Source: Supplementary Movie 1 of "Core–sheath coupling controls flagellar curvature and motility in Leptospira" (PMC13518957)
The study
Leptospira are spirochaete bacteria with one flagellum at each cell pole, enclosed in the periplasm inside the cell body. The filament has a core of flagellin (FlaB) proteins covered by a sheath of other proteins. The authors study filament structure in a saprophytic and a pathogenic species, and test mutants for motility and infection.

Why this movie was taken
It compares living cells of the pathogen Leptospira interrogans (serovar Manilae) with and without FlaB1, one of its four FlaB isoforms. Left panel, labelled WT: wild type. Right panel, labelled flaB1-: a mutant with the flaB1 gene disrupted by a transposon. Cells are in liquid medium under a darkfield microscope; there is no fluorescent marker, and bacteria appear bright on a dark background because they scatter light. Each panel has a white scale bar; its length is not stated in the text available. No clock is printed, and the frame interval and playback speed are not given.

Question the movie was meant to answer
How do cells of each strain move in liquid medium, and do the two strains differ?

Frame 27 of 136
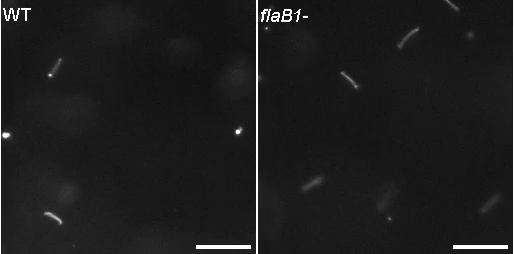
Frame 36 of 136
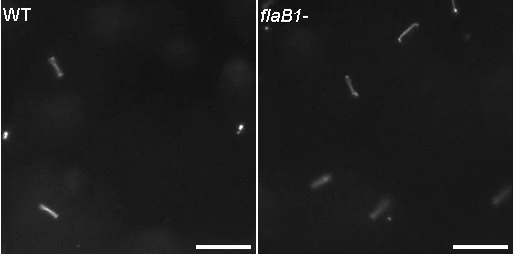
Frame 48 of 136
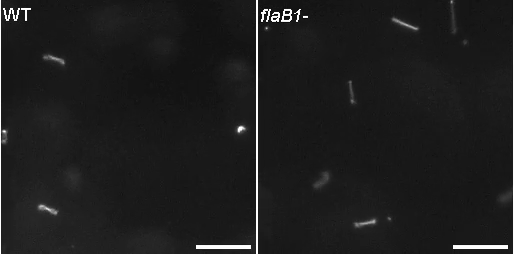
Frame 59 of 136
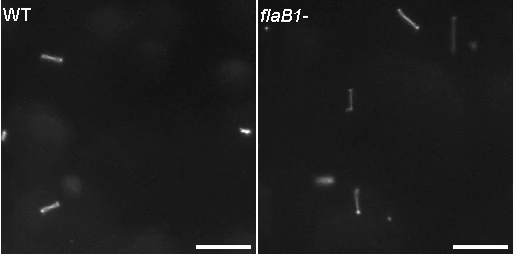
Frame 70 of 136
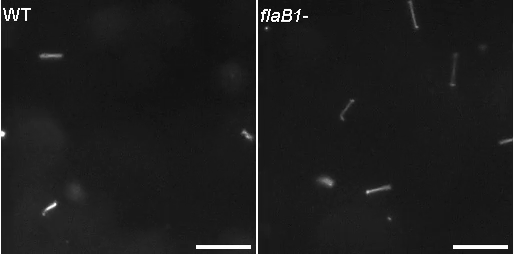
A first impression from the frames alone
Slow and fast cells of both strains curve with about the same radius, so turning seems set by distance travelled and not by time. Frames: three cells with very different pace follow clockwise arcs of similar tightness. The upper wild-type cell runs repeated loops (heading the same way near frames 87, 110 and 136, so roughly 23-26 frames per loop). The lowest mutant turns through roughly 240 degrees over frames 48-85 at about half that pace or less. The centre mutant creeps several times slower still, yet its axis follows its path through more than 200 degrees over the whole movie. By rough estimate from the contact sheets each radius is about one body length. Established for other swimmers: near a wall, yaw and speed both scale with motor rate, so curvature is independent of speed. Inference: curvature here is geometric (body rolling near glass, or fixed body/pole shape) and is unchanged by loss of FlaB1, even if motor rate or thrust varies. The notes reported a shared turning sense but not this shared radius.

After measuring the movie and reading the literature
Three spirochaete arcs match; most others do not
Three chosen spirochaete cells with very different speeds trace clockwise arcs of roughly similar size, but over 13 tracks the tightness varies more than twentyfold, and one wild-type cell ran straight and then looped at almost the same speed, so distance travelled does not set the turn.

The proposal was that slow and fast Leptospira of both strains curve with about the same radius, so turning follows distance and not time. Tests of its cause (height above glass, viscosity, more fields) cannot be run on this one movie, and the tests that could be run came out mainly against it.

I tracked position and body axis through 136 frames and fitted circles. Debris barely moved, so turning is not drift.

For the three named cells the observation roughly holds, 3 of 3: radius about 16-22 px for the upper wild type, 16-20 for the lowest mutant and 24 for the centre mutant, at about 5, 2.1 and 0.65 px per frame. All turn clockwise on screen.

It does not generalise. Over 13 tracks, from about 11-12 cells, whole-track radius runs from 9.5 to 251 px, and turning rate is not related to speed per track (Spearman 0.20, p=0.52). The one clear positive is within the upper wild-type cell, 0.90, which includes its slow phase. Even there, at 5.2 px per frame it turned 11 degrees in ten frames, then at 5.7 px per frame it turned 211. The lowest mutant held 2.0-2.2 px per frame while its turn per 12 frames fell from 110 to 17 degrees. Seven of 10 testable tracks contain both straight and tight spells at matched speed; three of these move fast enough to trust, and three of the 10 showed none.

A weaker rule, that a cell in a turning state has a radius near one body length, fits six selected cells (0.47-0.96 lengths). Taking all 11 curving tracks, radius runs from 8.7 to 45 px and tends to rise with speed, although my cut favours that trend.

The likeliest cause, inferred and untested, is the ordinary one: a rolling chiral body near a surface is steered mostly one way, by an amount that varies with gap, tilt or end shape. Clockwise bias fits; counter-clockwise spells in slow wild-type cells and mixed focus signals do not add support. Speed-independent curvature near walls is already stated for E. coli, broad circle radii are measured for E. coli, and straight and curved sections within tracks for P. aeruginosa.

The source paper reports velocity and says the mutant swims like wild type in liquid; path curvature was not found in the text, supplements or peer review passages I read. Fig. 4 could not be opened. No comparison of strains is claimed.

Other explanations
1. Proposed rule: one radius for all cells, curvature fixed by geometry (about 3%). For: 3 of 3 named arcs within 1.5-fold; turning follows speed within the upper WT cell, 0.90. Against: scatter over 13 tracks and matched-speed switching in 7 of 10.
2. Weaker rule: in a turning state, radius is about 0.5-1 body length whatever the speed (about 8%). For: 6 cells, R/L 0.47-0.96. Against: those arcs were chosen for curving; over all 11 curving tracks R is 8.7-45 px and tends to rise with speed; cells 5 and 1, both about 0.7 px/frame, differ 2.9-fold.
3. Changing hook/spiral end shape steers the cell (about 20%, can combine with the wall). For: end shapes visibly vary. Against: no clear change as the lowest mutant straightens; poorly resolved.
4. Rotational diffusion alone (about 5%). For: slow cells wobble both ways. Against: sustained turns of about 217-750 deg.
5. Pivoting about a stuck point, for some slow cells such as the upper mutant (473 deg in a small area). Not tested; does not fit translating loops.

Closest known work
Nearest: PMC4438609 (opened), E. coli near surfaces: clockwise circles on no-slip walls, and the explicit statement that curvature is independent of swimming velocity since rotation rate scales with it. Same: the mechanism proposed. Differs: E. coli, theory and simulation. Left as new: only its application to Leptospira, which these data do not support as a common radius.
PMC5155295 (opened): P. aeruginosa; tracks split into linear and curved sections, curvature falls with speed. Same: straight/curved switching. Differs: external flagellum, pili.
PMC13078776 (opened): E. coli surface circles, 382 trajectories, radius distribution peaking about 10 um. Same: surface circling. Differs: organism.
PMC7419657, PMC7434897, PMC8837006 (opened): Leptospira crawling, reversal, force; no path radius in the passages read.
PMC7065911 (opened): 'trajectory' there is of filaments.
Tahara 2018 on crawling: PMC5976277 tried, not in the open collection, not read.

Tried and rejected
Pooled turning rate vs speed: weak, carried by one WT cell, absent per track. Radius vs speed in curving windows: rises, but overlapping windows and a selection cut. Focus proxies for height: weak and mixed. Smoothed path heading: unreliable for slow cells, so body axis used. Compression-like jump near frames 109-115: same in both panels, loops continue through it. Strain comparison: 5 WT and 8 mutant tracks, one field each; not claimed. Cannot be run here: distance from glass, varied viscosity, more fields.

